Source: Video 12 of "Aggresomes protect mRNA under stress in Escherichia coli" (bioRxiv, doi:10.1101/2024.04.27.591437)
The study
The authors stress E. coli, for example with arsenite, and ask how mRNA behaves in aggresomes. mRNAs are tagged with the Pepper RNA aptamer, which is made visible by the green dye HBC530. Single molecules are followed with Slimfield, a fast, high-intensity laser fluorescence method.

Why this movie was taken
It belongs to the single-molecule Slimfield work. The caption gives only the number. The text cites it for tracking in living cells, together with a figure on an in vitro test; no cell outlines are evident in the supplied frames, so it is probably the in vitro test, but this is unsure. In that test, biotinylated Pepper RNA is fixed to a passivated coverslip through neutravidin and bathed in HBC530, with 488 nm excitation and 5 ms exposures. Single panel; cyan is the fluorescence, presumably dye bound to Pepper RNA. The printed clock runs from 0 to about 1448 ms over 250 frames (about 5.8 ms apart). Scale bar 2 µm.

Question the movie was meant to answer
How does the fluorescence of Pepper RNA with HBC530 appear at millisecond time resolution, and how does it behave during continuous imaging?

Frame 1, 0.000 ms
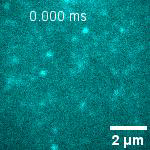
Single Pepper RNA aptamers are probably what is lighting up here, each holding an HBC530 dye and, if this is the in vitro test, tethered to passivated glass through biotin and neutravidin. Pepper is a short folded RNA with a dye pocket. From other work, free HBC530 is nearly dark because its excited state loses energy by internal twisting; the pocket holds it rigid, so a bound dye emits under 488 nm light. Binding is reversible, so a spot can go dark because its dye bleaches, enters a dark state or leaves, and fresh dye from the bath may relight the RNA. Continuous illumination will probe how long each complex keeps emitting, which determines how well tagged mRNA can be tracked into aggresomes.

At the start, a handful of complexes stand out as compact spots about 0.3 µm wide at half height, roughly diffraction-limited and so far larger than the RNA itself. Others are fainter, and a few broader, blurred patches could be RNA or dye out of focus or moving during the 5 ms exposure. The surrounding haze probably combines weakly emitting free dye with other background. No rod-shaped cell outlines appear, which favours the coverslip assay. One frame cannot show whether spots are immobile or single molecules.

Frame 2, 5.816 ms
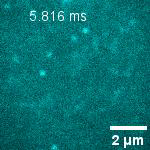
The brightest complexes stay put, which supports tethering. Four or five spots, including the three brightest near the centre, reappear within about 0.1 µm of where they were 5.8 ms earlier. A small RNA free in water (assuming a diffusion coefficient of some tens of µm²/s) would typically wander about a micrometre in that time and smear during the exposure. Binding to the glass, probably through neutravidin, would explain this, although nonspecific sticking would look the same.

Emission is less steady than position. One central complex, about 1 µm above the lower-left one, has lost roughly a third of its light in place, and several weaker spots have faded or disappeared, perhaps because dye bleached, entered a dark state or left its pocket; photon noise could also account for some of this. The broad patches have mostly faded or changed shape, as expected if they are mobile or out-of-focus dye or RNA. The haze has dropped across the whole field, by about a tenth of its displayed level. That suggests rapid early bleaching or dark-state entry in the background dye, since the lower-left complex held its light, although two frames cannot show whether the fall will continue.

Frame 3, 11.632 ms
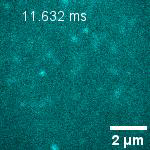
The tethered complexes hold their places for a third exposure while their light output falls unevenly. The three brightest central spots and those at the top and bottom edges stay within about 0.1 µm of their earlier positions, so surface attachment now looks firmer. The uppermost central complex has dimmed clearly and a weaker one near the centre has nearly sunk into the haze, while its neighbour is about as bright as before. Such differences point to separate events at each RNA rather than a shared drop in illumination. A single dye should switch off in one step, so partial dimming could mean it went dark partway through the 5 ms exposure, that a spot holds several dyes, or simply photon noise. Bleaching and dye loss remain indistinguishable.

Several broad patches recur in place, so I correct my earlier reading: these are probably out-of-focus or slow material, not freely diffusing RNA.

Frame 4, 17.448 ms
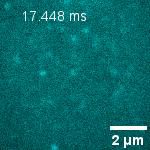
The tethered complexes stay attached, but most of the first bright ones are still losing light. The three central spots and the one at the bottom edge reappear in place at 17.4 ms. The uppermost complex is down to about half its light at 0 ms and the one above the lower-left complex to about a third; the lower-left one has dimmed less, and the top-edge spot is also weaker. The haze keeps falling as well. Early bleaching or dark-state entry shared by many dyes would produce this, although the middle complex has held nearly level, so the loss differs between RNAs.

A weak spot near the centre goes the other way and stands out more clearly than 5.8 ms ago, nearly twice as bright, which is more than noise should give. This is more likely a dye recovering from a dark state than one dye leaving and another binding. Pepper binds its HBC dye one to two orders of magnitude more tightly than earlier green aptamers bind theirs [PMC11802350], so spontaneous exchange is probably much slower than one frame, although strong light might hasten release. Arrival of a new dye or RNA remains possible. The faint, broad patches also persist or fluctuate, leaving their origin unresolved.

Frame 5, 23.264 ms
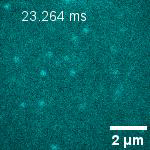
Emitters are now lighting up as well as fading, so the population looks like a changing mix of bright and dark complexes. A compact spot appears about 2 µm below and to the left of the lower-left central complex, another lights about 1.6 µm beneath that complex, where a faint spot had shown at 0 ms, and a third appears near the centre, where there had been only haze. The weak central spot brightens again in place, which favours real recovery over noise. The three main central complexes stay attached, though the middle one is slightly weaker and more diffuse, and several faint patches above and beside them have disappeared.

The new emitters could be dyes leaving dark states, RNA or dye landing on the glass, or empty aptamers catching dye. Tight affinity limits how fast dye leaves, but an already empty pocket needs only a dye to arrive. Each new spot is about ten times the scatter of empty background, so noise is unlikely even in one frame; how long each stays lit will say more about its cause.

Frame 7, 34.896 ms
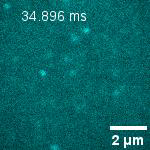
The tethered complexes separate here into durable and short-lived emitters. The two spots that lit up below the lower-left central complex are only faint in the next exposure, at 29 ms, and gone by 35 ms. A bright exposure followed by a weak one is what a clean switch-off partway through the second exposure would leave. The third new spot, near the centre, instead holds its light through 29 and 35 ms, so it is a real emitter. The spot above the lower-left complex fades more gradually in place, and the left-hand spot sinks toward the haze. The uppermost and lower-left complexes stay put and look as bright as before or brighter, so a fall in laser power is not the cause.

Such brief flashes fit poorly with empty aptamers catching dye, because a tightly held dye should stay lit until it bleaches or goes dark. Dye or RNA touching the glass briefly, rapid blinking or very fast bleaching are better guesses.

The uppermost complex, dimmed earlier, has recovered, so that loss was not permanent bleaching of a lone dye. The middle one remains broad and faint, perhaps out of focus or loosely tethered.

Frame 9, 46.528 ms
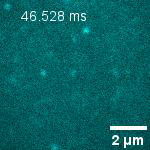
Emission is now changing complex by complex: the uppermost central one strengthens in the same place and stands out most, while others weaken. The spots at the top-left corner and bottom edge also persist, so illumination has not simply fallen. The short-lived spot near the centre, lit in three exposures from 23 to 35 ms, is absent at 41 ms. This all-on, then all-off course is what a lone dye should give when it bleaches, enters a dark state or leaves the glass. The middle complex, in contrast, weakens over two successive exposures to a faint trace, and the lower-left one dims but stays put. Graded loss suggests several dyes, rapid blinking averaged within each exposure, or slight defocus; photon noise may account for the smaller dip.

A patch about 4 µm to the right of the lower-left complex, and about 1 µm lower, brightens in place, then falls by more than half 6 ms later. Having been visible in two consecutive exposures, it is probably a real emitter, and its abrupt dimming fits bleaching, entry into a dark state, or departure from the glass. Only a later return at that spot could favour blinking or rebinding over permanent loss.

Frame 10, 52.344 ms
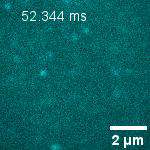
The uppermost central complex, the brightest emitter 6 ms ago, loses about half of its light within one frame interval and leaves a weaker spot in the same place. The lower-left complex, slightly brighter than before, and the steady spots at the top-left corner and bottom edge rule out a general fall in illumination. The RNA probably stays tethered while its dye changes state. If it holds one dye, that dye may have gone dark partway through the 5 ms exposure, and the next frame should then be dark. A lasting dim level would suggest that one of several dyes was lost. As this complex has dimmed and recovered before, a reversible dark state remains as likely as bleaching.

The middle complex is slightly clearer again, still broad, so its fade was reversible too. The patch to the right holds the same faint level as 6 ms ago, so its loss was not complete.

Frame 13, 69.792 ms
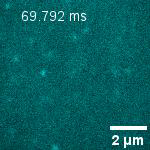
The uppermost central complex falls to about a fifth of its recent peak at 58 ms, then sits at about a third from 64 to 70 ms, always in the same place. It does not go fully dark. A lone dye that switched off partway through the earlier exposure would have left nothing behind, so this weak plateau suggests a second, dimmer emitter at the site, or one dye blinking faster than the exposures can resolve. A tethered RNA whose HBC530 is entering and leaving a dark state would fit the second reading.

A spot toward the left edge, faint at first, brightens at 58 ms and remains visible in place for two more exposures while wavering. It is therefore more likely an attached emitter than a brief visitor. The middle complex stays near its recovered level as a broad patch, then looks slightly weaker. The lower-left complex and the bottom-edge spot keep emitting throughout. Individual RNAs thus still differ in emission, while the haze continues a slow decline, so some background dye is probably still being bleached or driven into dark states.

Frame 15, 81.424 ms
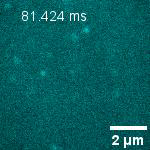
The uppermost central complex returns to full strength, so its loss near 52 ms was not permanent bleaching of a lone dye with no replacement. It stays faint at 76 ms, then by 81 ms is among the brightest emitters again, within about 0.1 µm of its old position. The tethered RNA probably remained there throughout. Either its HBC530 left a dark state, or that dye bleached or escaped and a fresh one filled the pocket. Dye swapping restores the light of another aptamer, Mango, in fixed cells [PMC7062757], so the second route is realistic, and a gap of a few tens of milliseconds could suit either.

The complex was dim rather than dark at every exposure between 58 and 76 ms. A single clean switch-off and switch-on would give at most two partial frames, which hints at rapid blinking or more than one dye.

The lower-left complex keeps emitting, the middle one stays broad, and the bottom-edge spot dims, so brighter illumination does not explain the recovery.

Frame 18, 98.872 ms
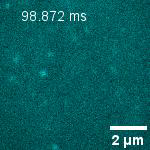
The uppermost central complex cannot sustain its recovery: it is bright in only one exposure, drops to a weak signal by 87 ms, and stays weak, with a slight rise at 93 ms, through 99 ms. A freshly captured, tightly held HBC530 could still bleach that fast, but a tethered RNA whose dye flickers in and out of a dark state explains the repeated rises more simply. The lingering dim level does not fit one clean on/off switch; blinking averaged within each 5 ms exposure or a second weak emitter could produce it.

The middle complex also fades, from a broad patch at 87 ms to a weak one. The lower-left complex, in contrast, stays put and ends slightly brighter, while the left-edge and bottom-edge spots keep emitting, so illumination has not fallen. By 99 ms the lower-left complex has been detectable throughout, which may mean a photostable dye, several dyes, or exchange too quick to resolve.

The emitter about 1 µm above it is the central complex that dimmed in the first exposures. It has never quite gone out, and it now wavers in place at about a third of its starting light, so its early loss was partial, as if one of several dyes went dark or a single dye now spends much of each exposure off.

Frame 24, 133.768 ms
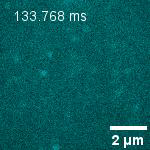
The RNA–dye complex at the left edge now fluctuates strongly and reversibly. It falls to about half its light between 105 and 111 ms, recovers in the same place at 116 ms, becomes one of the brightest spots at 128 ms, then drops by more than half at 134 ms. It is never fully dark in these exposures. The lower-left complex emits throughout and the bottom-edge spot persists, so illumination did not dip. Capture of a fresh HBC530 would probably take about 100 ms or longer, assuming micromolar dye and a binding rate of 10⁷ M⁻¹s⁻¹ or less. A half-depth dip lasting one exposure is therefore better explained by a dark state of a few milliseconds, shorter than the exposure, or by one of two dyes blinking. A tether swinging out of focus could contribute.

The uppermost central complex stays at its weak level without another burst, so it still has an emitter even if one dye has bleached. The complex about 1 µm above the lower-left one wavers but stays put and is easy to see in every exposure. Faint spots toward the lower right come and go near the noise level.

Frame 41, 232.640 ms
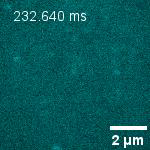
The longest-lasting bright RNA–dye complex, at lower left, runs out of light in two steps. It holds a bright level to 180 ms, drops by about a third at 186 ms, keeps a dim level for eight exposures to 227 ms, and is undetectable in place at 233 ms. Each drop is complete within one frame interval, as expected when a single dye bleaches, enters a dark state or leaves. Two dyes lost in turn is the simplest reading, although blinking could mimic it. The complex above it weakens, and the bottom-edge and top-left spots persist, so illumination has not failed.

Other sites fluctuate. The uppermost central complex flares to about twice its weak level at 215 ms, then sinks toward the haze by 233 ms. It had kept emitting weakly since its burst at 81 ms, so the flare needs no fresh dye; a dark-state recovery or a second dye would do. An emitter about 4 µm directly to the right of the lower-left complex, and about 1 µm above the patch that brightened at 41 ms, strengthens at 198 and 233 ms. That lower patch itself returns at 204 ms, which favours blinking or rebinding there over permanent loss. The left-edge complex keeps switching.

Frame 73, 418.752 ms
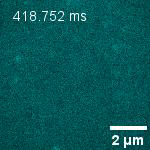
The surviving RNA–dye sites now spend more of their time dim or dark, yet several still relight. The left-edge complex wavers at a weak level to about 350 ms, with a bright exposure at 326 ms, is lost in the haze at 355 and near 390 ms, then is bright again in place at 419 ms. A weak emitter about 1.1 µm below it shows at 326 ms and again, fainter, at 419 ms, so it too probably switches. The brightest event is new: a compact emitter in the upper right flares at 250 ms, is weak in the exposure on either side, and shows again at 308 ms. Such repeats from one place suggest attached RNA whose dye blinks or is replaced.

The lower-left complex is not finished. It glimmers in place at 268 and 279 ms, then stays dark, so its loss at 233 ms was not bleaching of a lone, unreplaced dye. The complex above it also strengthens at 256–268 ms. The emitter directly right of the lower-left complex is clear at 297 ms and weak otherwise. The top-left spot keeps its light to 279 ms and is lost by 297 ms, compatible with bleaching. The bottom-edge spot outlasts them all, perhaps through several dyes, rapid exchange or a fluorescent contaminant; its persistence argues against failed illumination.

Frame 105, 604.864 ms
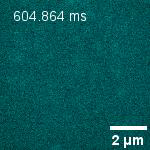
An emitter near the right edge now gives the clearest reversible switching. It lights at 471 and 477 ms, is undetectable at 483 and 489 ms, returns in the same place at full strength from 494 to 518 ms, then is gone by 529 ms apart from a faint trace at 535 ms. The same spot had flashed at 273 and 314 ms. A dark gap of about 12 ms is probably too short for an emptied aptamer to catch fresh HBC530 at micromolar dye, so a dark state of one dye on a tethered RNA is the better guess for that gap; a neighbour landing at the same spot is unlikely.

Other sites are fading or rare. The left-edge complex rises to its brightest since 128 ms at 436 ms, drops by more than half 6 ms later, is lost around 470–506 ms, returns weakly in place at 512 ms, and only glimmers after that. An emitter about 3 µm above and to the right of the bottom-edge spot shows at 477 and 483 ms, having last flashed at 268 ms, and is then lost. Gaps that long could be dye capture as easily as dark-state recovery.

The bottom-edge spot is still faintly visible and the haze persists, so the laser is on. By 605 ms few complexes emit at once, so any replacement by fresh dye is too slow or too short-lived to keep most sites lit.

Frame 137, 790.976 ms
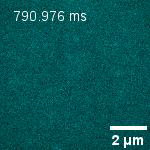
The left-edge RNA–dye complex revives once more. It relights in place at about 616 ms, peaks at 628 ms, stays lit for some 40 ms while wavering, and sinks into the haze by about 675 ms. Only a few weak glimmers had come from it since 512 ms. Recovery from a dark state or capture of fresh HBC530 would both fit.

A compact emitter near the top-right corner switches cleanly. It is absent at 622 ms, bright at nearly constant strength from 628 to 640 ms, a little weaker at 646 ms and absent at 651 ms. Sharp on and off edges around a level plateau are what a single dye should give. About 23 ms fixed in place is long for a chance contact with the glass, so a tethered aptamer that caught a dye or left a dark state is more likely, though brief sticking remains possible. A weaker emitter on the right is lit from about 646 to 663 ms.

After 698 ms no new emitter stands out clearly from noise. The bottom-edge spot persists and the haze barely changes, suggesting that illumination continues. Most aptamers are therefore probably empty or hold dark dye, while some RNA may itself be damaged or detached.

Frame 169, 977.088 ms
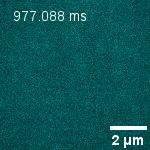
One old Pepper RNA site breaks an otherwise nearly dark interval. At 896 ms the complex about 1 µm above the lower-left one, bright at the start and last clearly seen near 268 ms, flashes for a single exposure at its original place. The light is well above noise and absent 6 ms before and after. A return to the same point after some 600 ms suggests that the RNA is still tethered. So long a gap suits capture of fresh HBC530 by an emptied pocket, though recovery from a long dark state fits too; the quick end could be bleaching or another dark state.

The left-edge site makes no clear burst, and other faint patches come and go near the noise level. Darkness in single exposures is not total loss, however. Averaged over this interval, the middle complex, the patches on the right and the bottom-edge spot still give a weak glow, roughly a quarter to two-fifths of their starting light, while the left-edge and lower-left sites have nearly lost theirs. Those lasting sites may hold several dyes, swap dye quickly, or be contaminants. The haze barely changes, so excitation has probably continued. Slow dye capture, bleaching or light-damaged RNA could all keep the rest dark.

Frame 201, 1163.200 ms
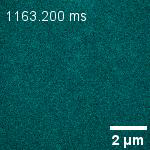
The Pepper RNA population remains mostly dark, but two sites light up. The complex about 1 µm above the old lower-left site, which flashed at 896 ms, relights in the same place at 1024 and 1029 ms and again, fainter, at 1053 ms. Repeated light from one point is hard to explain by chance landings and favours a tethered RNA. The gap of about 130 ms before it would allow capture of fresh HBC530, while the roughly 20 ms gap within the series looks more like a dark state.

A second emitter, about 2.5 µm above and to the right of the field's centre, is lit at 1128 and 1134 ms and absent in the exposures before and after. It is compact, and a small molecule diffusing freely would smear over 5 ms, so it was probably held on the glass for about 12 ms. It could be a tethered aptamer whose dye left a dark state, an empty one that caught fresh dye, or RNA or dye touching the surface. Its abrupt on and off would suit a single dye.

The flashes show that excitation and detection still work. Some emitters can still turn on, but too rarely to offset earlier losses, as expected if most dye is bleached and replacement is slow. The bottom-edge spot is still faintly traceable, again unlike a lone complex.

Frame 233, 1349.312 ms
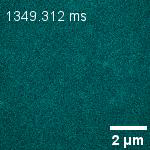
Several emitters switch on, so the Pepper RNA population is sparse and intermittent rather than finished. One in the left half, about 0.8 µm above the old lower-left site, builds from 1280 ms, is very bright at 1291 ms, weak at 1297 ms and gone by 1303 ms, then flashes again in place at 1326 ms for one exposure. An emitter cut by the left margin is brightest at 1227, 1285 and 1320 ms, and lost in the haze at 1256 ms. Repeated light from one spot favours attached emitters over chance landings, probably tethered RNAs whose HBC530 recovers from dark states; a gap of about 25 ms seems short for dye capture, though it cannot exclude it.

A compact emitter about 3 µm right of the field's centre rises over 1309–1314 ms, peaks at 1320 ms and fades through 1326 ms. Four exposures in one place mean that it was held on the glass, and its uneven light suggests blinking within exposures. It could be a late dark-state recovery, a dye capture or surface sticking.

The bottom-edge spot fades and returns close to the noise level, faintest near 1349 ms.

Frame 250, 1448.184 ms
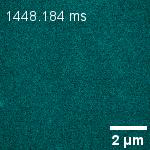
The Pepper RNA population ends the movie almost dark in any one exposure, with no convincing new burst between 1349 and 1448 ms. The emitter right of centre gives a few faint glimmers from 1361 to 1384 ms, and the left-margin emitter leaves faint traces in its old place, the last at 1448 ms. Averaged over this interval, the middle complex, the patches on the right and the bottom-edge spot still glow weakly in place, while the lower-left site gives nothing, so a few sites hold or keep renewing some emitter.

The haze is steady, so excitation probably continues and some weakly emitting dye may remain. Over the whole movie, most bright complexes lost their light within a few hundred milliseconds, after wavering and sometimes relighting in place. The lasting sites shifted together by about 0.2 µm, as a slowly drifting coverslip would carry them, which supports attachment to one surface. Dark-state blinking ending in bleaching, with slow or rare replacement by fresh HBC530, probably explains the losses and the late returns best, though damaged or detached RNA remains possible. If tagged mRNA behaves similarly in cells, tracks would be short and gapped, and a vanished spot need not mean that the mRNA has left.

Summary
Pepper RNA probably holds HBC530 rigid enough to fluoresce, while unbound dye stays nearly dark. If this is the in vitro test, neutravidin tethers each RNA to the glass. That fits emitters that keep their places within about 0.1 µm, apart from a shared drift of about 0.2 µm over the movie. Under continuous excitation their light was far less steady than their position. Several compact emitters were bright at 0 ms, and many had faded within tens of milliseconds. The uppermost central complex dropped from 47 to 58 ms, flared at 81 and 215 ms and otherwise held a weak level to about 230 ms. The left-edge complex fluctuated until about 669 ms. The lower-left complex lost its light in two steps, at 186 and 233 ms, then only glimmered at 268 and 279 ms. By 605 ms few emitted at once. Later flashes were rare but real, some at old sites (896, 1024–1053 ms) and some new (1128–1134, 1227–1326 ms). Dark-state blinking ending in bleaching, with slow or rare dye replacement, is my best explanation. Dye loss and RNA damage or detachment remain possible.

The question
The movie answers the question partly. It shows well that, if these emitters are Pepper–HBC530 complexes, they can be detected in 5 ms exposures as compact spots about 0.3 µm wide above haze (0, 34.896 ms), and that they stay in place (0 to 98.872 ms). Under continuous imaging they fluctuate, go dark and sometimes relight (52–81, 471–518, 896–1053 ms), and most bright ones are lost within a few hundred milliseconds (604.864, 1448.184 ms). Some emitters switch within one frame interval, as a single dye should: a spot near the centre lit only from 23 to 35 ms, the top-right one from 628 to 646 ms, and the lower-left complex in its last loss at 233 ms. Others dim gradually or hold weak plateaus, so the movie does not show that every spot is one molecule. Nor can it separate blinking, bleaching and dye exchange. Without an RNA-free control, contaminants remain possible, and the assay's identity is itself inferred.

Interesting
1. Dark gaps range from about 12 ms (right-edge emitter, 483–489 ms) to about 130 ms and some 600 ms (the complex above the lower-left one, 268 to 896 to 1024 ms). This could mean a brief dark state plus slower recovery or dye capture. Confidence is high for relighting and low for two processes. Test: vary HBC530 concentration and laser power separately. Capture should quicken with more dye, whereas dark-state recovery should not.

2. The haze loses about half of its total fall by 12–17 ms and about four-fifths by 100 ms, then creeps down to a level that is nearly flat after about 600 ms. Surface-bound or out-of-focus dye may bleach while bath dye is replenished, or light may drive dye into a dark-state balance. Confidence is high for the fall and low for its cause. Test: insert dark intervals, and image dye without RNA.

3. Emitters differ greatly in lifetime. The lower-left one passes through a dim level before going dark, whereas the bottom-edge spot, the middle complex and two sites on the right still glow weakly, on average, to the end. Clusters, several dyes, quick dye exchange or contaminants could explain this; confidence is high for the difference and low for its cause. Test: label the RNA with a second, covalent dye, and count its bleaching steps.

